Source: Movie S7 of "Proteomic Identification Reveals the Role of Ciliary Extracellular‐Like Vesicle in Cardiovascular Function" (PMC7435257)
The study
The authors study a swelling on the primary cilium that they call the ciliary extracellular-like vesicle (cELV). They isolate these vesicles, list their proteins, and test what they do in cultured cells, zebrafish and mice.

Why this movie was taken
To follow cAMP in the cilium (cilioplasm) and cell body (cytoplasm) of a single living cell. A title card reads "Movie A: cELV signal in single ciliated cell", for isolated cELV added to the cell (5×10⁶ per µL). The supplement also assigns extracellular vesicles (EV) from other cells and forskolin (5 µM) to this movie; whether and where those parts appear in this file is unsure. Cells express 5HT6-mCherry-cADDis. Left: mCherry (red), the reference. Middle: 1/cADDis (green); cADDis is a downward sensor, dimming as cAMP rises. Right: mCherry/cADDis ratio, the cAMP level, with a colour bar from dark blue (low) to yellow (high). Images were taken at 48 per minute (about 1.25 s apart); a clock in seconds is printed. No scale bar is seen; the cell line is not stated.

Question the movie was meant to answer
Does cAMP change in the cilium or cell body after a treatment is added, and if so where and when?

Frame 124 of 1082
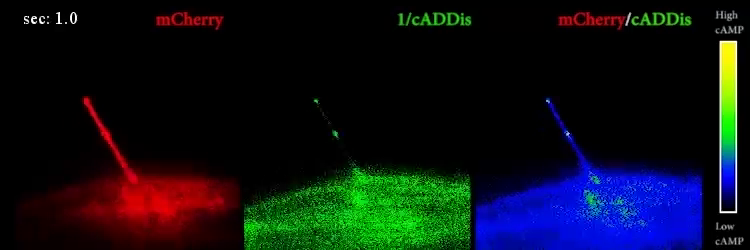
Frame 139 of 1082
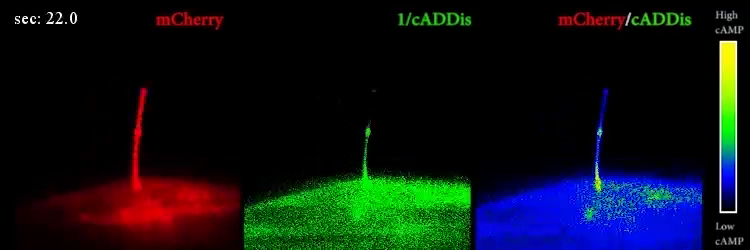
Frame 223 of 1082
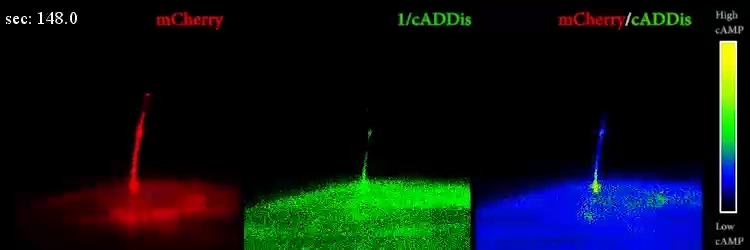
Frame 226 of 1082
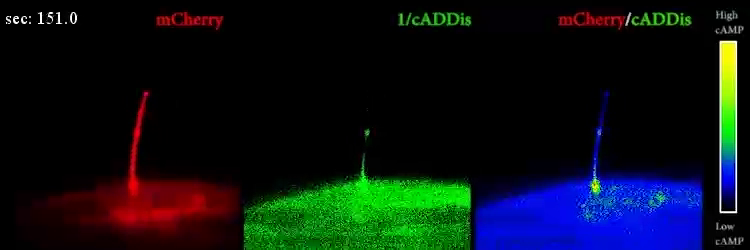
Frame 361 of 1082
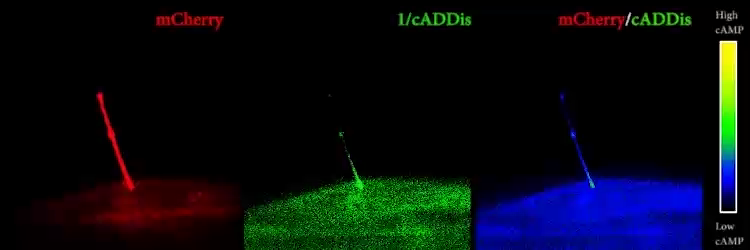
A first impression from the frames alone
The fixed mid-shaft bulge may gain and lose cADDis signal with the base while the shaft around it reads lower. Seen: the bulge's 1/cADDis spot is small at -50 to 1 s, looks larger and brighter at 22-91 s, and is smaller again by 148-325 s. The bulge keeps its position and a broadly similar mCherry appearance. Its higher-ratio specks outlast the cytoplasmic ones. Inference: a swelling of the kind the study calls cELV could be a separate cAMP pool on a living cilium, one that responds to added cELV. Simpler alternatives are that more sensor in a wider structure crosses the detection threshold, or that focus changed.

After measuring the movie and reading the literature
Bulge on cilium brightens, but probably from display
In one cell, a fixed bulge on the cilium looks brighter in the cAMP channel for about 80 seconds after vesicles are added, but the shaft below it brightens almost as much, the onset coincides with the cilium swinging upright, and the display tracks sensor amount in this cell and jumps mid-movie, so a separate cAMP pool is not shown.

One cilium, in one cell, carries a fixed swelling halfway up. The first reader thought it might gain and lose cAMP-sensor signal with the base, like a small compartment. The tests that would decide this (raw channels, an insensitive sensor, other bulged cilia) cannot be run on these files.

What is seen: the swelling stays put. Its green spot brightens from a mean of 50 before vesicles to 80 at 21-100 s, then returns to 53 and ends at 22; green over displayed mCherry rises 1.69-fold. Baseline is noisy, 6 to 89, and the first 18 s after addition show no clear change. The jump comes at 19-22 s, as the cilium finishes swinging upright. The shaft below rises almost as much (+22 against +30), while distal shaft and tip darken; a gain at the base is not measurable.

The separate-pool reading is not supported. In this cell the panel named 1/cADDis is black where there is no sensor and brighter where mCherry is brighter, in 135 of 135 testable frames. A true reciprocal would do the reverse. The ratio panel follows mCherry times green, not divided by it, in 8 of 8 frames. A thick swelling therefore looks "high cAMP" even at rest, and the thin shaft is clipped. The apparent outlasting of the cytoplasm comes largely from one jump near 151 s.

Several results limit my own reading. Pose cannot explain the later decline: at matched angles green still falls, and the late correlation with angle shrinks from 0.68 to 0.13 once time is held. Whether pose explains the rise is untestable, since only one later sample shares the baseline pose. The polarity test is flat in the EV cell (37 of 70 frames) and confounded by haze in the forskolin cell, so I claim it for the cELV cell only. At matched displayed mCherry the swelling is 1.5-3 times greener than proximal shaft, and the tip first loses green while its mCherry holds. A real response shared by the proximal cilium stays possible, about 22%.

The paper prints this cell in Figure S6a, where the spot brightens and fades without comment; its 0 s panel resembles the dimmest baseline sample. The text speaks of cilioplasm, cytoplasm and base. Figure S7a averages three cells, and its 1/cADDis ends up while this movie's green ends down. The nearest other paper opened, PMC6484033, uses the same sensor on cilium and cell body, with no bulge in the passages read.

Verdict: a real brightness change in one cilium, cause untested, most likely thickness, display and pose; a separate pool about 4%.

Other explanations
1. The proximal cilium as a whole responds to cELV and the bulge merely reports it, about 0.22. For: shaft rises with bulge; the decline is not a pose effect; the authors plot a cilioplasmic rise, N=3. Against: at 0-18 s bulge is not clearly above baseline (p=0.32) and shaft is lower, 0.7-1.8 against 9.9, whereas Fig S7a steps up at addition; panel polarity is doubtful.
2. Bleaching or gain change as sole cause, about 0.07. For: cytoplasmic mCherry falls to 0.49 of baseline, jumps exist, late decline survives pose matching. Against: no cytoplasmic step matches the bulge's doubling at 19-22 s (155 to 158).
3. Bulge is its own cAMP pool, about 0.04. For: excess over shaft at matched mCherry; it keeps signal when the tip loses it. Against: the excess exists before cELV; its changes are shared with proximal shaft and base.
4. Bulge swells or takes up added vesicles, about 0.02. Against: bulge mCherry 189 to 179, width 6.61 to 6.38 px at 21-100 s.

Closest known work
Nearest: PMC7435257 (source; opened): same cell in Fig S6a, averaged cilium in S7a; what is left is only the bulge trace itself, which is not interpretable as cAMP here. PMC6484033 (opened in passages): same sensor and panel layout (1/cADDis, mCherry, ratio), cilium against cell body after vasopressin and forskolin; no bulge-specific signal in those passages. PMC10226274 (opened in passages): review of ciliary cAMP compartments, including higher basal cAMP with cilium-targeted cADDis; no swelling result in those passages. PMC8077156 (title and abstract opening only): ciliary and cytosolic vesicles differ; not cAMP imaging. PMC4811770 (title and abstract opening only): cAMP dynamics differ between parts of the sperm flagellum.

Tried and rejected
Pose as the cause of the later decline: rejected by pose matching. Displayed mCherry as sole cause of the rise: rejected, green/mCherry rises 1.69-fold. Bulge width as cause of the rise: not supported, rho with green 0.25 at 21-150 s, but 0.76 after 151 s. Green saturation in cytoplasm: rejected, at most 1% of pixels >=250. Polarity test as a general property of all three cells: rejected, EV cell 37 of 70. First tracker failed at frame 91 and was replaced. Base values in tilted baseline frames are weak; the 148 s sample has a short track. S6 and S4: no comparable bulged cilium.

